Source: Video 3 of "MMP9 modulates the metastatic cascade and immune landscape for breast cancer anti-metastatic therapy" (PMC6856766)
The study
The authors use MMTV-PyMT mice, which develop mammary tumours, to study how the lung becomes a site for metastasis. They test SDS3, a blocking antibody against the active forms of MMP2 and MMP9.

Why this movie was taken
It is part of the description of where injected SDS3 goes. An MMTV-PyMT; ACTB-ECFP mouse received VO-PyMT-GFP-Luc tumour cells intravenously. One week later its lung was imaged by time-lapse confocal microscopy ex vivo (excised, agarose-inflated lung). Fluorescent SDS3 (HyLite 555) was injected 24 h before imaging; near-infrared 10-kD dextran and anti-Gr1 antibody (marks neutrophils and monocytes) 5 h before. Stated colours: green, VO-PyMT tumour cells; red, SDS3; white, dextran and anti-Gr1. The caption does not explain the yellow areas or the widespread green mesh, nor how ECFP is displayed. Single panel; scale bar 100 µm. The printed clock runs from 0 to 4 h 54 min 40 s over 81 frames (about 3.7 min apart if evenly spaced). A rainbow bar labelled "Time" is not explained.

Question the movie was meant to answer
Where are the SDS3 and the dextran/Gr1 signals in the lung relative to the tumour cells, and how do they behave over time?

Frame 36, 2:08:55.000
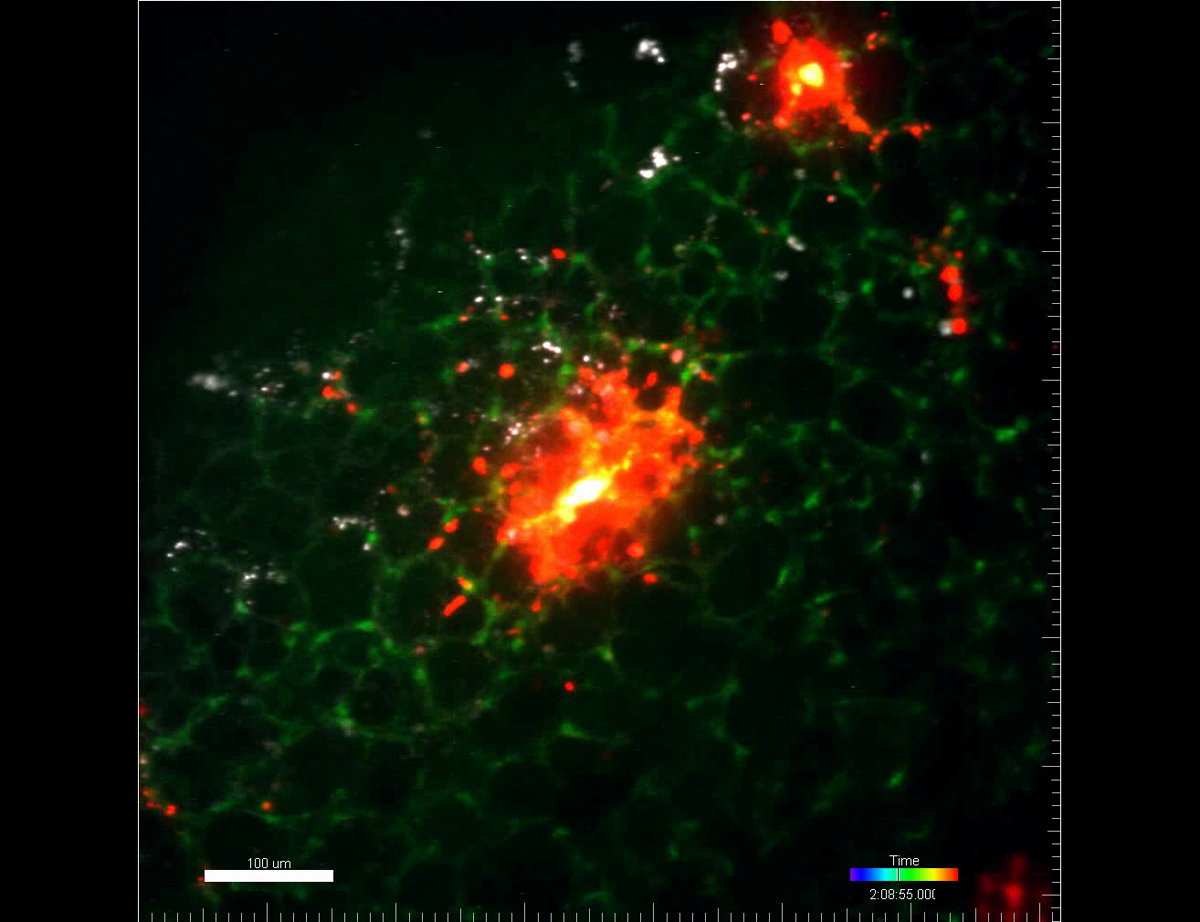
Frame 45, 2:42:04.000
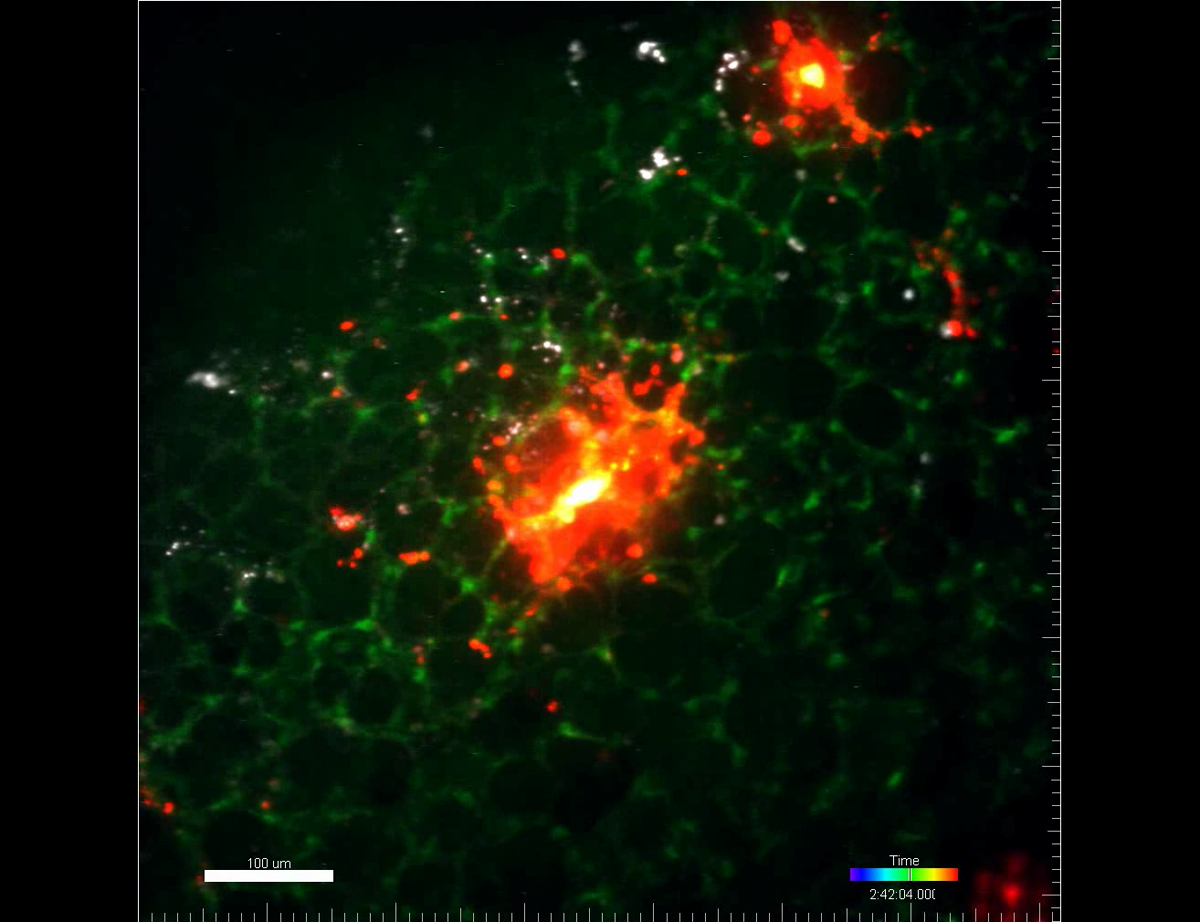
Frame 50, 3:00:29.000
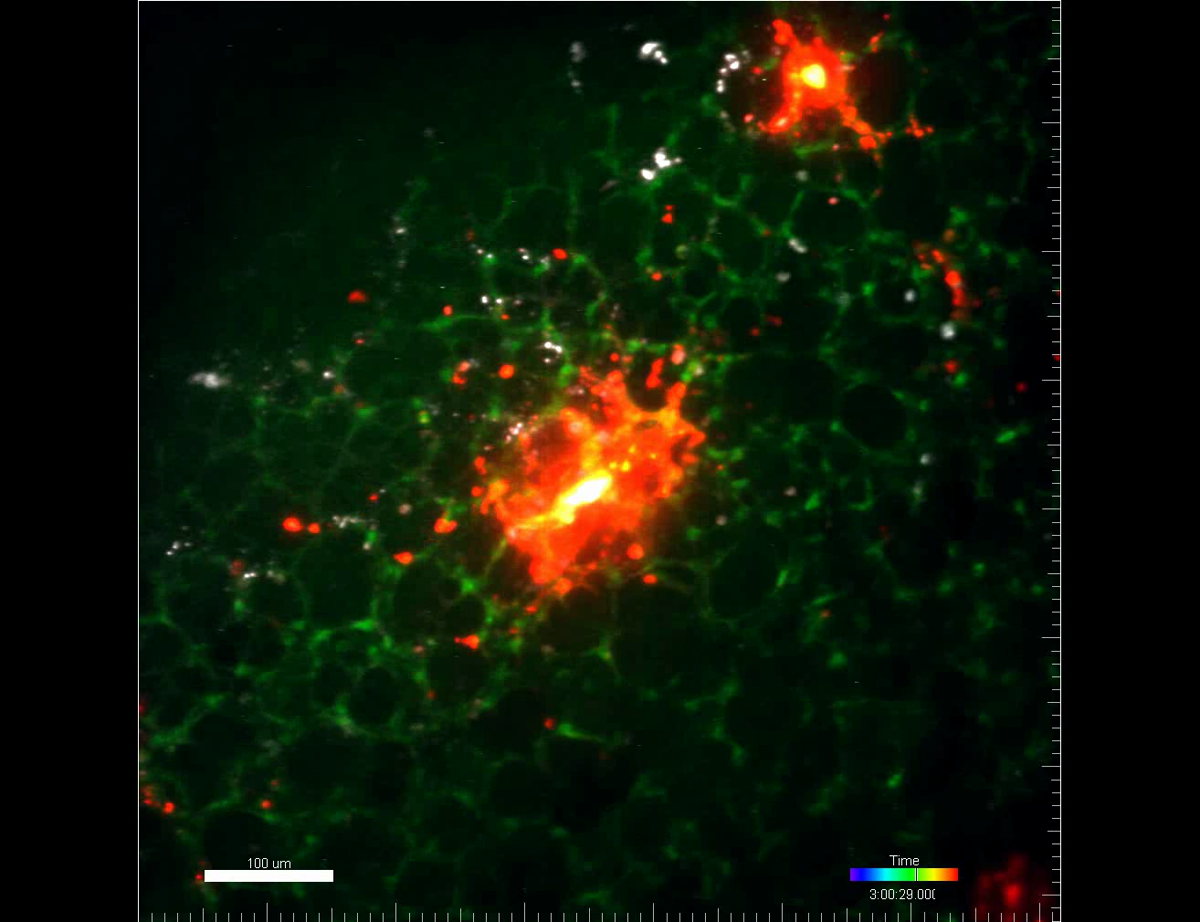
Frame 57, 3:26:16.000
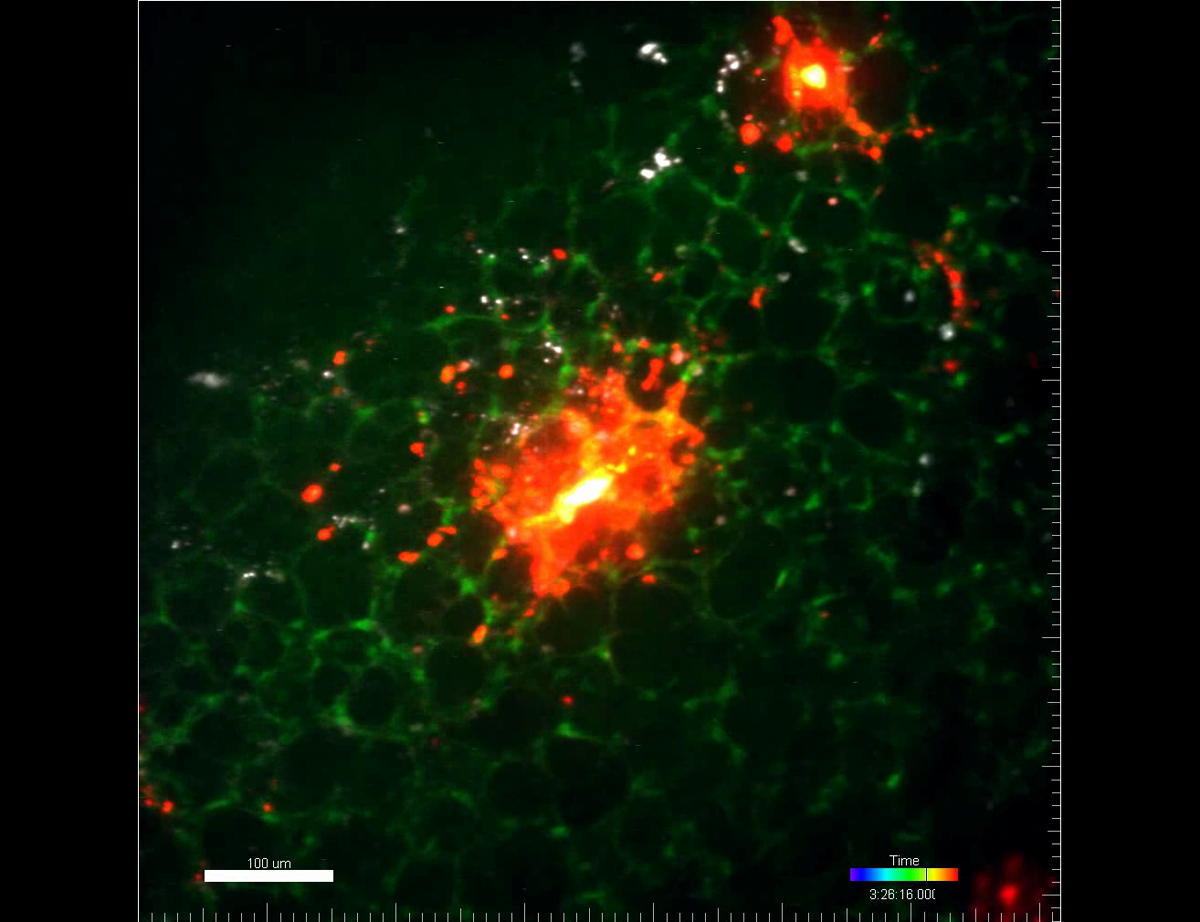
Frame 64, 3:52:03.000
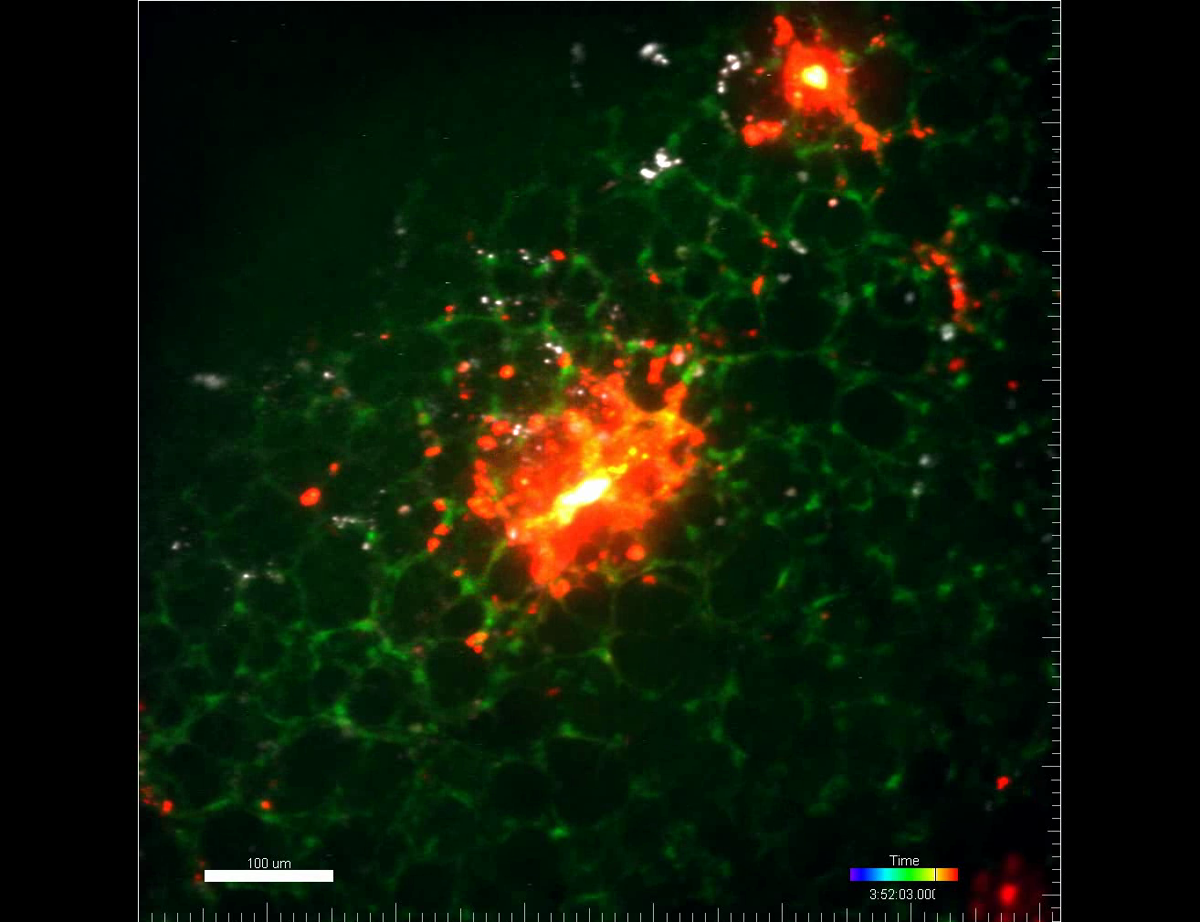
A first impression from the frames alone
SDS3-labelled cells leave the tumour-associated mass and partly return, carrying the antibody away from the colony. Seen: from about frame 36 several discrete SDS3 bodies spread from one flank of the larger focus (frames 37-44). Some reach the dextran/Gr1 cluster (frames 44-46) and go beyond it (frames 49-51). Bodies are then seen closer in, while the flank margin fills with rounded SDS3 bodies (frames 53-60). The core and dextran/Gr1 cluster hold position. Established: phagocytes can take up antibody and crawl at micrometres per minute. Inference: tumour-retained SDS3 is not a fixed deposit. A motile cell pool exchanges between the colony and nearby septa, so SDS3 signal in the septa need not mean active MMP there. The start overlaps the depth shift at frame 36, but later displacements occur against steady septa.

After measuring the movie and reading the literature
Antibody-carrying cells roam beside a lung metastasis
In one excised mouse lung, cells carrying the injected MMP-blocking antibody began roaming beside a small tumour after about 1.5 hours, and one of them went out to about 210 µm and came back, but whether the cells came out of the tumour mass itself was traced in very few cases.

The question is whether SDS3, the MMP-blocking antibody, sits still at a lung metastasis or is carried about by cells. The limits come first. One field was tested; there is no z-stack, no isotype movie of equal length and no lineage marker. Export from the tumour mass was not demonstrated: of 32 listed long tracks from frame 36 on, 6 moved outward by at least 25 µm, 3 inward and 23 neither, and of 13 that began at the mass edge only 1 ended at 30 µm or more. Shell crossings give no stable net direction.

Movement itself is real. Video 4 is the same recording without red, so subtraction isolates SDS3. The left flank is mostly still for about 85 minutes, with a few earlier movers. From frames 25-28 bodies about 12 µm across begin to travel while the septa stay in register and in focus. A depth jump follows at frames 35-36, so the first reader's start at frame 36 mixes biology with a change of plane. Afterwards about a third of flank steps exceed 1.2 µm/min, against 3-10% before. Red appears first at 50-100 µm, then at 100-200 µm. The image series shows bodies reaching and passing the dextran/Gr1 cluster.

Return rests on 1 isolated body, hand-linked and faint in one frame: 119 µm at frame 46, 212 at frame 51, 126 at frame 57. The population does not return; the outer shell stays occupied. The margin does fill with bodies, which fits arrival as well as return. The core shows no loss, but it is partly saturated.

Moving bodies add little green or near-infrared in Video 4; 23 and 13 of 182 detections exceed the thresholds. Most are therefore not bright tumour-GFP or dextran/Gr1 cells, though no moving positive control exists. Myeloid identity is inferred from the paper's flow cytometry. The trigger is untested; an excised-lung change is plausible because the upper-right focus also becomes more active. Videos 2, 5 and 6 end too early to test this.

The paper says SDS3-positive cells 'swarm around' foci and concedes Fc or opsonic uptake; Figs 3 and S3 show no tracks. Cargo-loaded monocytes crawling in excised agarose-filled lung are known (PMC7661932). What remains is a modest new case with a caution: moving SDS3-positive bodies in septa need not mark local MMP activity.

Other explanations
1. Bodies already in septa or below the plane come into view at the depth shift: contributes; sole cause about 12%. For: step in red at frames 35-36, long tracks first seen 43-52 µm out. Against: motion from frame 25 at constant depth, and long displacement after the shift.
2. Arrival or swarming towards the focus, as the paper says, is the dominant direction: about 25%. For: the 0-20 µm signal doubles after frame 45, core not depleted, 23 of 32 tracks without net radial change. Against: 6 outward against 3 inward, and outer shells rise after inner ones.
3. Ex vivo state change (warming, hypoxia, death signals) starts the motion: about 50%, compatible with the best explanation, untested. For: marked rise at about 90 min, smaller rise at the upper-right focus (about 6 to 35-104 µm2/frame). Against: strongest on one flank; a few bodies move earlier.
4. Identity swaps: about 10% for motility, but a serious threat to departure and return. For: crowded flank, up to about 8-10 µm/min at 3.7-min sampling, gate-dependent flux. Against: the far-left excursion is isolated.
5. Migrating tumour cells: about 5%. Against: little moving green signal in V4; a few orange bodies remain possible.
6. Stage drift: excluded, at most about 1.2 px.

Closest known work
Nearest opened: PMC7661932, ex vivo agarose-filled mouse lung; nanoparticle-loaded CD68+ monocytes move up and down blood vessels and are tracked, and monocytes/macrophages gather at tumour cells. Same: injected cargo carried by crawling phagocytes in an excised lung for hours. Left as new: the cargo is an MMP-blocking antibody, next to an established focus, with delayed onset and one excursion out and back.
PMC6856766 (source, passages opened): swarming and myeloid uptake, not direction or return.
PMC8485030, PMC5742122 (search openings only): reviews of patrolling-monocyte crawling.
Headley 2016 was not retrieved; an id I guessed was an unrelated paper.

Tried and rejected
Net flux from shell crossings at three gates: small, gate-dependent counts, no net export or return. Core depletion: none seen, but saturated. V2, V5, V6 as comparisons: transient red is very low (means 0.7-17 px against 911 px in V3 at different lags, scales and red displays; V5 maximum 333), but they end before or near the V3 onset, so absence was not counted. V5 IgG as specificity control: diffuse red, no conclusion. Drift rejected as a cause. Frame 36 as onset rejected in favour of about frames 25-28.

